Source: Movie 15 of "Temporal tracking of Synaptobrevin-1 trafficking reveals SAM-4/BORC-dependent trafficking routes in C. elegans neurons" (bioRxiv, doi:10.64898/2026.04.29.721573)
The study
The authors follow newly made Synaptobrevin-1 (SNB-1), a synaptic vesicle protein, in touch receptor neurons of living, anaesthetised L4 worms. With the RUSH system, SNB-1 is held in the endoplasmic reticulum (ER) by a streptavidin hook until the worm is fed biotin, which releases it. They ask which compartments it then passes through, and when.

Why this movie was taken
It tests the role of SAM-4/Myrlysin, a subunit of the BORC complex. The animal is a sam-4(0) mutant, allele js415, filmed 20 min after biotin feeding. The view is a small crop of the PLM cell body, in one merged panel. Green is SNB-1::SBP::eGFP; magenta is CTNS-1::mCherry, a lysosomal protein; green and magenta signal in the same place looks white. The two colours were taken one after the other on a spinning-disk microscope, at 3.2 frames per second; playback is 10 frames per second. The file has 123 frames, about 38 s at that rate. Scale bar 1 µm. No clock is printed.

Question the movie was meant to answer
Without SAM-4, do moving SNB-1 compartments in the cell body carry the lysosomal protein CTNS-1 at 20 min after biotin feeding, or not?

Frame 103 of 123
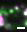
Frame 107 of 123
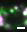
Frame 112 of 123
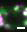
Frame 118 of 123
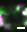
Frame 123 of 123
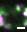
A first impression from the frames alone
An SNB-1-rich carrier reaches a mixed SNB-1/CTNS-1 compartment and stays joined with two unequal ends. Frames: the carrier, stalled nearby until about frame 109, makes a short fast approach, touches the small compartment by frame 112 and does not leave in the remaining 3.4 s. The joined object keeps an SNB-1-rich end and a paler end. Inference: newly released SNB-1 may meet lysosomal proteins by carriers docking in the cell body, as well as by leaving the Golgi together. Polarity argues against complete mixing. The movie ends too soon to show the outcome, and overlap below the resolution limit remains possible.

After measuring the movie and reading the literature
A vesicle stops beside a lysosome-marked compartment
In one mutant worm neuron, one of two small packages rich in a synaptic vesicle protein that came close to a compartment also carrying a lysosomal protein stayed beside it for the movie's last 3.4 seconds, while the other left within about a second, and the images cannot show whether either touched or joined it.

What could not be tested comes first. No raw channels, depth, later frames, second sam-4 cell-body movie or usable wild-type contact count were available, so attachment, transfer and any role of SAM-4 remain untested. The evidence is two close approaches in one cell; one persisted and one did not.

The biological question is how newly released synaptic vesicle protein comes to share membranes with lysosomal proteins: by leaving the Golgi together, or by a carrier meeting a compartment that already holds them. The first reader saw a possible case of the second.

The late event is real. Fitting two spots to the full-resolution brightness, the carrier closes from 4.9 px at frame 109 to 2.5 px at 112, then remains at 2.2-2.5 px, about 0.3 um, through frame 123. The object is longer than the compartment ever was alone: long sigma 1.8-2.0 px against 1.3-1.5. Its axis turns by about 55 degrees and it shifts right by about 2 px while landmarks stay put, but the compartment has moved as far without a partner.

Several measurements count against firm docking. In frames 5-7 another carrier sat 2.9-4.0 px from the same compartment and then left. The late pair is dimmer than the sum of its parts, about 228 against 325 units; simulated pairs at that spacing return 320, and the early contact stayed additive. A partner leaving focus explains this most simply; partial merging or acid dimming of the tag could too. The fit has a distance floor, and a single elongated source also splits into two, so two surviving bodies are not proven. The 'unequal ends' rest on colour stored in 2x2-pixel blocks, with a block edge at the contact, and the green offset lies inside the control's range.

The carrier may not lack CTNS-1. Its integrated magenta-to-green ratio is 0.48-0.59, against 0.71 for the compartment, where a simulated pure green spot gives about zero. Compression settings are unknown, so this is suggestive. The compartment is mixed from the first frame. This contact therefore cannot be shown to be where the proteins first meet.

No clear docking appeared in 4 of 4 other movies, but none could test it fairly. The paper's only sam-4 cell-body figure, Fig 4A-B, follows a different spot. The text names carrier fusion with a pre-existing compartment as one of two open origins. The nearest opened paper, PMC11081264, describes shared SV-lysosomes but, in the passages read, no such event.

Verdict: one genuine, truncated apposition. Loose attachment is slightly ahead of chance overlap; transfer is undetermined.

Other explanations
(1) Chance overlap or pause at a different depth in a single-plane movie (~35%). For: missing light fits one body leaving focus; this carrier lingers elsewhere too; the earlier visitor left. Against: no separation in 12 frames, joint shift.
(2) Fusion or partial mixing in progress (~15%). For: sub-additive light; one elongated source fits nearly as well; the eGFP tag should be lumenal (inference from the lumenal hook), so an acidic partner could dim it. Against: elongation persists; defocus explains the same loss; transfer of either protein cannot be read.
(3) Codec or channel-lag artefact of the contact itself (~5%). For: 2x2-px colour, block edge at x=16, sequential channels. Against: contact is in full-resolution brightness for 12 frames. For the colour polarity alone an artefact is a serious possibility.
Cutting across these: two mixed bodies meeting rather than SNB-1-only meeting mixed; magenta/green ~0.5 in the carrier favours it, but display scaling and unknown compression leave it uncertain.

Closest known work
Nearest opened: PMC11081264 (passages), same lab and neuron: SV proteins share 'SV-lysosomes' with CTNS-1, sorted by LRK-1 and AP-3; the passages returned show no timed docking of a newly released carrier. Left as new: one live close approach of ER-released SNB-1 in a sam-4 cell body that outlasts the movie, with no transfer shown. PMC8186482 (passages): tethering, pore formation and kiss-and-run in late endocytic organelles of HeLa cells, and cites fusion of TGN-derived LAMP carriers with late endosomes; not neurons or SV protein. Not opened, search abstracts only: PMC5474736 (Golgi carriers dock on melanosomes, a lysosome-related organelle), PMC7478246 (SV precursors and lysosomes distinct in mammalian axons), PMC4199485 (SAM-4 and SV transport processivity), PMC6771566 (BORC and lysosome size).

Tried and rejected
Peak-pixel colour to call the carrier CTNS-1-positive: rejected, since simulated JPEG gives peak magenta/green 0.68-0.82 from a pure green spot at quality 50-75; replaced by integrated signal, which returns ~0 for pure green, though the true codec settings are unknown. Two-source fit as proof of two bodies: rejected by the single-source control. Joint shift as proof of attachment: rejected, the compartment alone moves as far. Whole-cell drift as its cause: landmarks do not follow. Duplicated frames: none. Colour polarity: inside the control's range. Transient-spot counts across movies: not comparable, not used.

